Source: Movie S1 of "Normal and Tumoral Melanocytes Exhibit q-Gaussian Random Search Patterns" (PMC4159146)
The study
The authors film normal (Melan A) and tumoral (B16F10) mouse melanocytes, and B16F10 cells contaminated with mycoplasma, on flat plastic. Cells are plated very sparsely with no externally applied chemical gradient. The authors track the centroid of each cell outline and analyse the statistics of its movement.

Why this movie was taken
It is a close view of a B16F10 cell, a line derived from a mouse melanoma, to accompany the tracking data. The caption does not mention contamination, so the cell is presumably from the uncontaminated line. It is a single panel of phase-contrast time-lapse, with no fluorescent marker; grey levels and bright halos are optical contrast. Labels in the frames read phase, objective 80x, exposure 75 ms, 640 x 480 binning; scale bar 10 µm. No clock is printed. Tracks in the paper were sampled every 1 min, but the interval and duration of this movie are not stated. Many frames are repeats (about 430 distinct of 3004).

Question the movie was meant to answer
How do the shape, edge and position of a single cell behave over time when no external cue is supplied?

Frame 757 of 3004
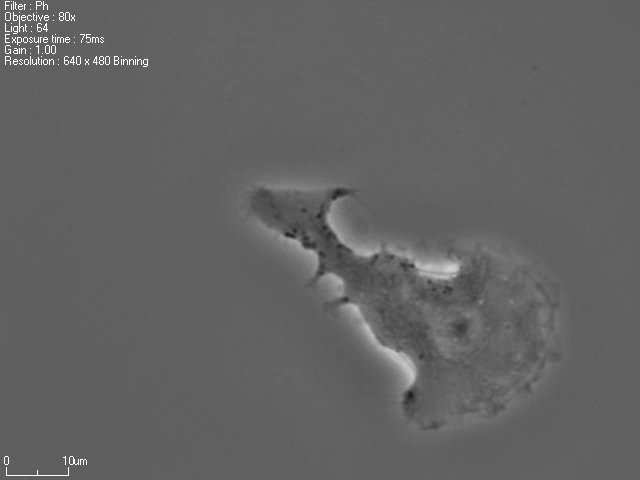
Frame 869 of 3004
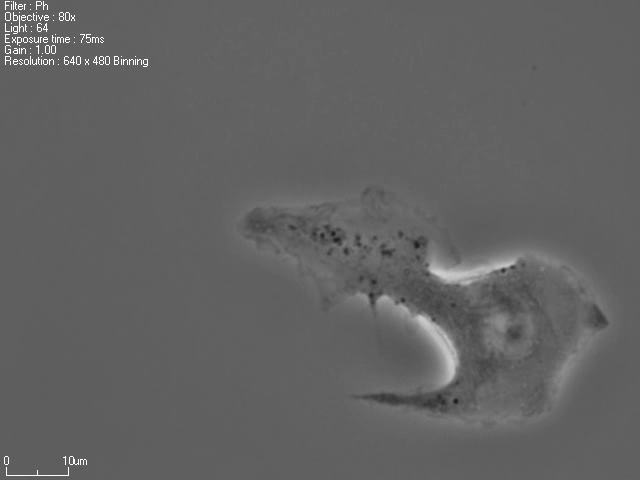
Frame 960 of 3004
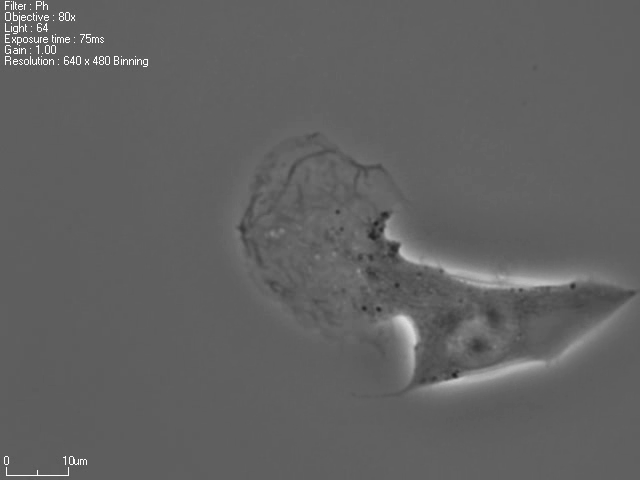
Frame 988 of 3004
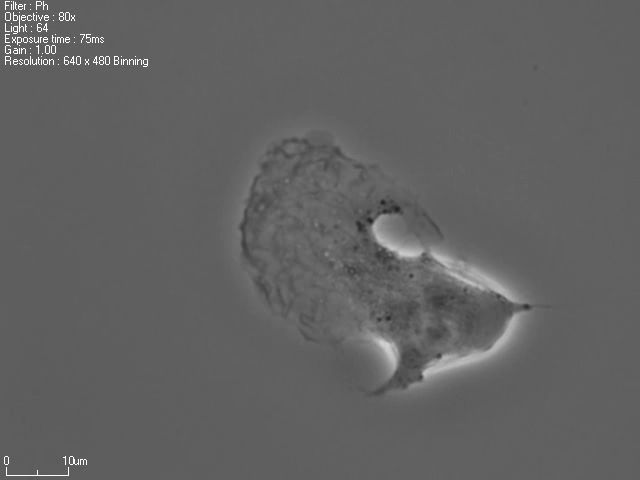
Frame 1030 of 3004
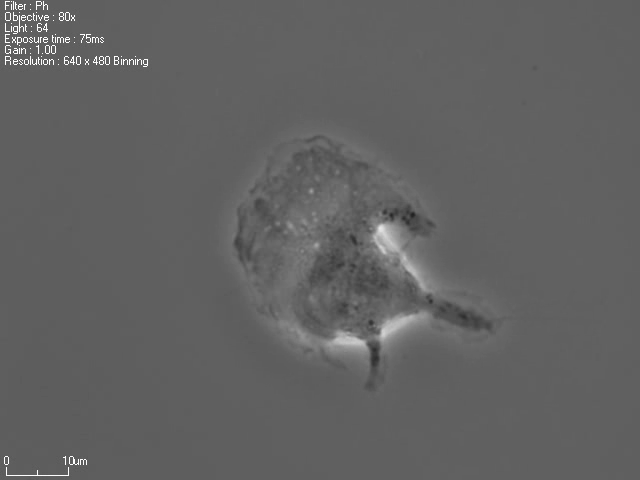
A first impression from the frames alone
Both ends repeatedly stop at nearly the same places, so the cell stays in a self-limited territory. Seen: after the first contest, one end's lamella repeatedly re-expands to within roughly 5 µm of the same limit. From about 1116 the other end does the same when it spreads, although it reached about 6 µm or more farther at 944-960 and never returned there. The full span is about 55-60 µm. Inference: a maximum cell length alone would limit the distance between ends but would let the pair drift. Near-fixed positions on the plastic point to retained adhesions, deposited matrix or a substrate feature. Known: MDCK cells on printed lines oscillate over their own matrix footprints (PMC8257581). The ground reached at 944-960 was touched only once, so this cell may prefer repeatedly visited ground.

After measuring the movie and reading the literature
One melanoma cell shuttles between nearly fixed ends
In one film, a lone mouse melanoma cell on bare plastic rocks back and forth while its two ends keep stopping near the same two places, probably because each end draws back only part of the way before it spreads out again.

One lone B16F10 melanoma cell on plastic rocks left and right while its outer rims return to nearly the same places. From about frame 1050, seven left stops fall within 5.9 um and five right stops within 3.2 um. The first reader's observation is real, with limits. The left range is 8.6 um if the stop at frame 511 is counted, and the far right excursion at 943-960 touched the picture's edge. The rhythm, about 320 movie frames, holds for five cycles from frame 1369; earlier swings are irregular. Drift is too small to matter.

What holds the limits is not tested: phase contrast shows neither adhesions nor matrix, and there is no second movie. The reader argued that a length limit alone would let the ends drift. That argument is weaker than it sounds. In ten of ten retractions over five cycles an end withdrew only 8-14 um from a cell about 52 um long, and a surrogate cell with just those retractions and spans scattered its stops by 2.8-3.0 um; the real cell scattered by 1.4-1.7 um. In the twelve events viewed, the next lamella grew from the drawn-back end. Partial retraction and re-spreading is therefore my best explanation, at about 60%.

Several measurements go against it. The real stops are tighter than the surrogate (joint P=0.026), whose mean drift is nearly zero by construction, and tighter on the plastic than in span. One right retraction, after frame 943, was about 25 um, yet the end came back. Tips slide inward, so they are not strictly pinned.

The rivals also fare unevenly. Late re-advance is almost wholly over visited ground, but 9 of 10 stops lie inside it, so its outer edge is not the wall, unlike the expanding domain of MDCK cells on lines. Preference for often-visited ground stays open. Fibre-like signal lay beyond the outline in 10 of 12 events, but did not measurably direct re-advance, and 11 of 12 later limits passed the detected tip. No scratch was found, in a test that detected an injected line.

The source paper calls migration in this movie constrained, with elongation forward and backward. Figures 1B and 3B show shuttling tracks and levelling displacement in other B16F10 cells; Figure 4 shows no clear oscillation. Figures 2 and 6 were not opened. Antiphase lamellae in melanoma cells are known on patterned substrates.

Verdict: a sound observation in one cell, and a new case of a known kind. Staining adhesions and matrix at the limits, or cutting one tip, would decide the cause.

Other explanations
1. Self-deposited footprint (about 20%). FOR: 99% of ground newly covered in the last 300 frames had been visited, though staying put gives the same; stops tighter on plastic than in span. AGAINST the footprint's outer edge as a wall: 9 of 10 stops have median depth 1.8-5.2 um inside earlier ground (exception L 1621, -1.0 um); no cycle-by-cycle expansion; next stop not clearly tied to the previous one (r=-0.42 R, 0.46 L, n=6 each). Preference for often-visited ground remains open. Needed: matrix stain, second cell on vacated ground, a rim test matched for cell length; none was run.

2. Retraction fibres set path and stopping point (about 12%). FOR: fibre-like signal in 10 of 12 events. AGAINST: newly covered ground not enriched for fibre signal (AUC 0.54 vs shifted controls 0.53, P=0.38, 12 events; only 1879 and 2467 clearly higher); 11 of 12 later limits passed the detected tip. Faint fibres may be missed, and no frame was used to prove that a fibre is a retraction fibre rather than a new filopodium.

3. Scratch or substrate feature (about 4%). No line at either limit: contrast 0.16 grey levels, controls 0.10-0.26; an injected one-level line scored 1.07 at the right limit. Only 24 frames served the left limit. Invisible chemistry is not excluded.

4. Drift or frame edge (about 2%). Drift at most about 0.3 um; the frame edge affects only the 943-960 excursion.

5. Something else (about 2%).

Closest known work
Nearest opened: PMC5436877 (passages read): human melanoma cells on fibronectin-coated posts show antiphase oscillation of two opposite lamellae, modelled through matrix signalling. Same: opposite lamellae taking turns. Differs: patterned substrate, other lines; passages read give no stopping positions on the substrate.
PMC11062138 (passages read): review; on one-dimensional lanes, a 'spread oscillatory' state with both ends oscillating, and footprint-driven shuttling. Differs: imposed lanes.
PMC8257581 (passages read): MDCK cells on lines bounce within a footprint domain that slowly expands. Differs: here no continuing expansion, and stops inside the visited area.
PMC7614879 (search abstract only, a check, not opened): retraction fibres as a memory of interphase shape in post-mitotic respreading. Differs: no division here.
Perez Ipina et al., confined/oscillatory footprint model: seen only as a citation; could not be opened.
LEFT AS NEW: in one B16F10 cell on unpatterned plastic, measured repeat stopping places of both ends over about five cycles.

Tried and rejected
Early segmentations lost lamellae or included halo; replaced by a check. Fibre-guidance test null overall. Scratch search null with a working injected control. Predicting each stop from the previous one failed. Footprint edge as a hard wall rejected: 9 of 10 stops inside visited ground. Simple carriage of the rims by the nucleus rejected by low slopes, although centroid slopes are 0.35-0.52. Nuclear positions were read by eye and partly interpolated. My first wording that the ends 'barely let go' was narrowed: retractions were 8-14 um, and one was about 25 um.

